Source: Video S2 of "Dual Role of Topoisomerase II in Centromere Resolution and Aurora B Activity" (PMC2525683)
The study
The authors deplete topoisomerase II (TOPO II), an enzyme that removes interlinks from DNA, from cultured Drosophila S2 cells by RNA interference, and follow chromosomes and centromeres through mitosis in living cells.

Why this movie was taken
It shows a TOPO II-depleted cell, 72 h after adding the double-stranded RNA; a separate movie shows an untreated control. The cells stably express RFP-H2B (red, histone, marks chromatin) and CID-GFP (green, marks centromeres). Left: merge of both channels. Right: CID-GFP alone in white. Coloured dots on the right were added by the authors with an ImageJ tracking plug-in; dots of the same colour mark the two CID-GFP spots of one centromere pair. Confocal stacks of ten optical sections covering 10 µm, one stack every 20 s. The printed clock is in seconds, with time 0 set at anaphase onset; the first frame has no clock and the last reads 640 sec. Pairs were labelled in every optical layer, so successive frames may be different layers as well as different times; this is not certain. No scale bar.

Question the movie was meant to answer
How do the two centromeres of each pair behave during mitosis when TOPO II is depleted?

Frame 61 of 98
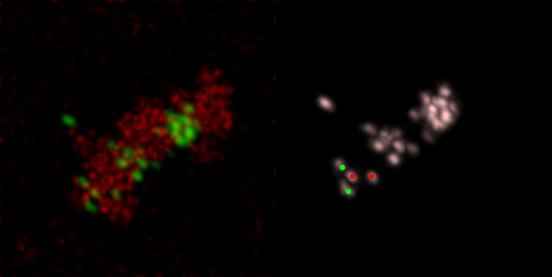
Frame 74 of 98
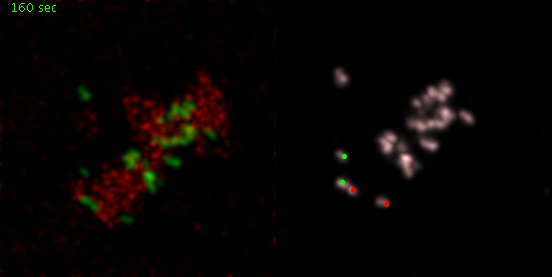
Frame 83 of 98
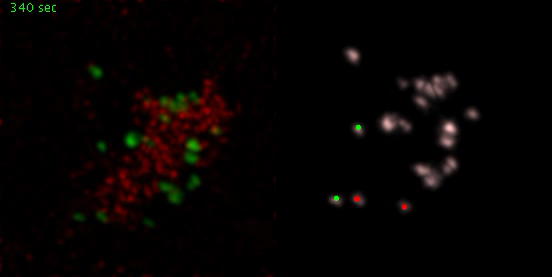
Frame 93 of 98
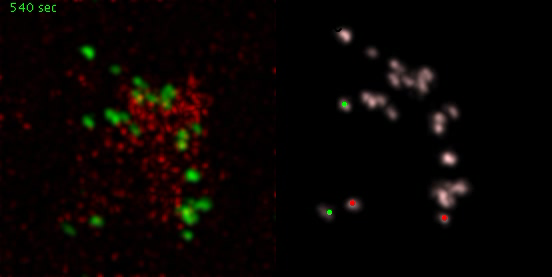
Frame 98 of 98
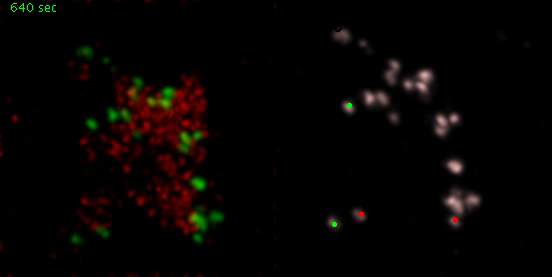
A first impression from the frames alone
The lagging sisters move outward along the equator, as if pulled toward a third attachment site. The notes treat these sisters as stationary laggards. Measured roughly against the midpoint between the opposing middle CID groups, they move farther away from 160 s to 340 s to 640 s, gaining about half their starting distance, in a direction nearly perpendicular to the main axis. A tether to the chromatin would be expected to hold or pull them in, and simple merotely between two poles gives no clear outward force. Inference: a third pole or cortical microtubule attachment near them would explain the outward motion, the three-way CID layout, the nearly perpendicular pair axes (each pair bioriented between a different two poles) and the pre-anaphase axis divergence. Multipolar spindles occur in cultured cells with extra centrosomes. Cell flattening or splaying arms could also push them out. This makes a third pole more plausible than the summary allowed.

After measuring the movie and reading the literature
Two lagging centromeres move outward in one cell
In one dividing cell lacking topoisomerase II, two centromeres that seem left behind creep outward while the rest of the set narrows, which could mean a third spindle pole but could also be a badly focused two-pole spindle, because microtubules are not visible.

The test that would decide this, microtubules or centrosomes near the two laggards, cannot be run: the movie shows only centromeres and chromatin, flattened. Everything below concerns one cell and two laggards.

In a normal anaphase, sister centromeres leave the equator for two poles and each set narrows. In this TOPO II-depleted cell two marked centromeres, one from each tracked pair, stay at one end of the plate and drift outward. The drift is real but smaller than reported: 25-29% farther from the other centromeres or chromatin between 160 and 620 s, not half, and about 1 um at an estimated scale. It is particular to these two. Without them the set narrows along the equator from 123 to 83 px, as in the control and the 96 h movie; with them it widens from 141 to 156 px. Their mean path is 52 degrees from the division axis, so 'nearly perpendicular' is too strong.

One feature suggests a third pole. The green sisters part with equal and opposite speed, so relative to the other centromeres the green laggard does not lag; the red sisters end on an axis almost at right angles to the green pair. 

Several measurements count against it. Chromatin does not demonstrably trail behind the laggards (11 and 5 of 25 frames), and the same test fails on the leading sisters, so I withdraw that support. The laggards part instead of converging. The red one runs close to the direction of the lower-right group, and 7 of 19 other tracks are at least as outward; only the green one stands out. In the first 160 s the green one moves the opposite way. The depleted spindles shown with tubulin in Figs 1B and 6D and movie S6 are bipolar, and strong fly Top2 mutants build bipolar spindles.

I therefore put a third pole and a splayed or rotating bipolar spindle level at about 35% each, merotelic or mechanical explanations at 22%, artefact at 8%. The cause is untested.

The paper shows this cell in Fig. 2B and seems to mark the parting red sisters, but does not discuss direction or pole number. Fig. S2D shows one depleted cell with several microtubule arrays after MG132 and Taxol. The nearest paper opened describes human multipolar mitoses with some sisters unseparated. What is left as new is the tracked outward path in this single cell. Tubulin and a centrosome marker imaged with CID would settle it; until then, this cell is best not used as a clean bipolar example.

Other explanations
(1) Broad, splayed or rotating bipolar spindle, with the laggards as the wide left edge of the lower set: about 35%. For: both laggards move about 3 px/min along the axis toward the lower pole; end heights match the lower-right group (y 213-224); red sisters share similar downward speed (3.9 and 3.5 px/min); depleted spindles shown are bipolar. Against: the lower set spreads about 100 px apart and the red sisters split sideways.
(2) Merotelic laggards with mechanical release or cell-shape change in linked chromatin, no third pole: about 22%. For: lagging chromatin is common after depletion (about 40% at 72 h, Fig. 1F); gain is small and mostly early. Against: the rest of the set narrows; outward force source not identified.
(3) Projection or reference artefact: about 8%. Against: drift is small and the width test uses no moving reference. Tilt in z cannot be excluded.

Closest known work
PMC2525683 (source, opened): shows this cell and reports laggards; outward motion and spindle number not discussed. 
PMC2289843 (opened), nearest for the third-pole reading: multipolar mitoses in human cells with some sister centromeres separated and others not, and 2-1-1 tripolar segregation. Differs: human cells, mainly fixed FISH, no TOPO II loss. Left as new: only the tracked outward motion of 2 laggards in 1 TOPO II-depleted fly cell. 
PMC4207652 (opened): strong fly Top2 mutants still make bipolar spindles; counts against TOPO II loss directly causing extra poles. 
PMC3719216 (opened): nothing useful on multipolarity. 
PMC2719800: not opened, abstract only. PMC2172859: could not be opened, so the usual frequency of multipolar S2 spindles is unchecked.

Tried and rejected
Chromatin trailing behind the laggards: failed, and failed its positive control; withdrawn. Two-cluster k-means axis: splits the plate lengthwise before about 300 s, so not used. Convergence of the laggards on one point: not found. Three clear direction clusters among 21 CID tracks: not found. 'About half' and 'nearly perpendicular': overstated. Drift as the cause: rejected. Literature searches: no direct hit for TOPO II loss with tripolar S2 spindles.

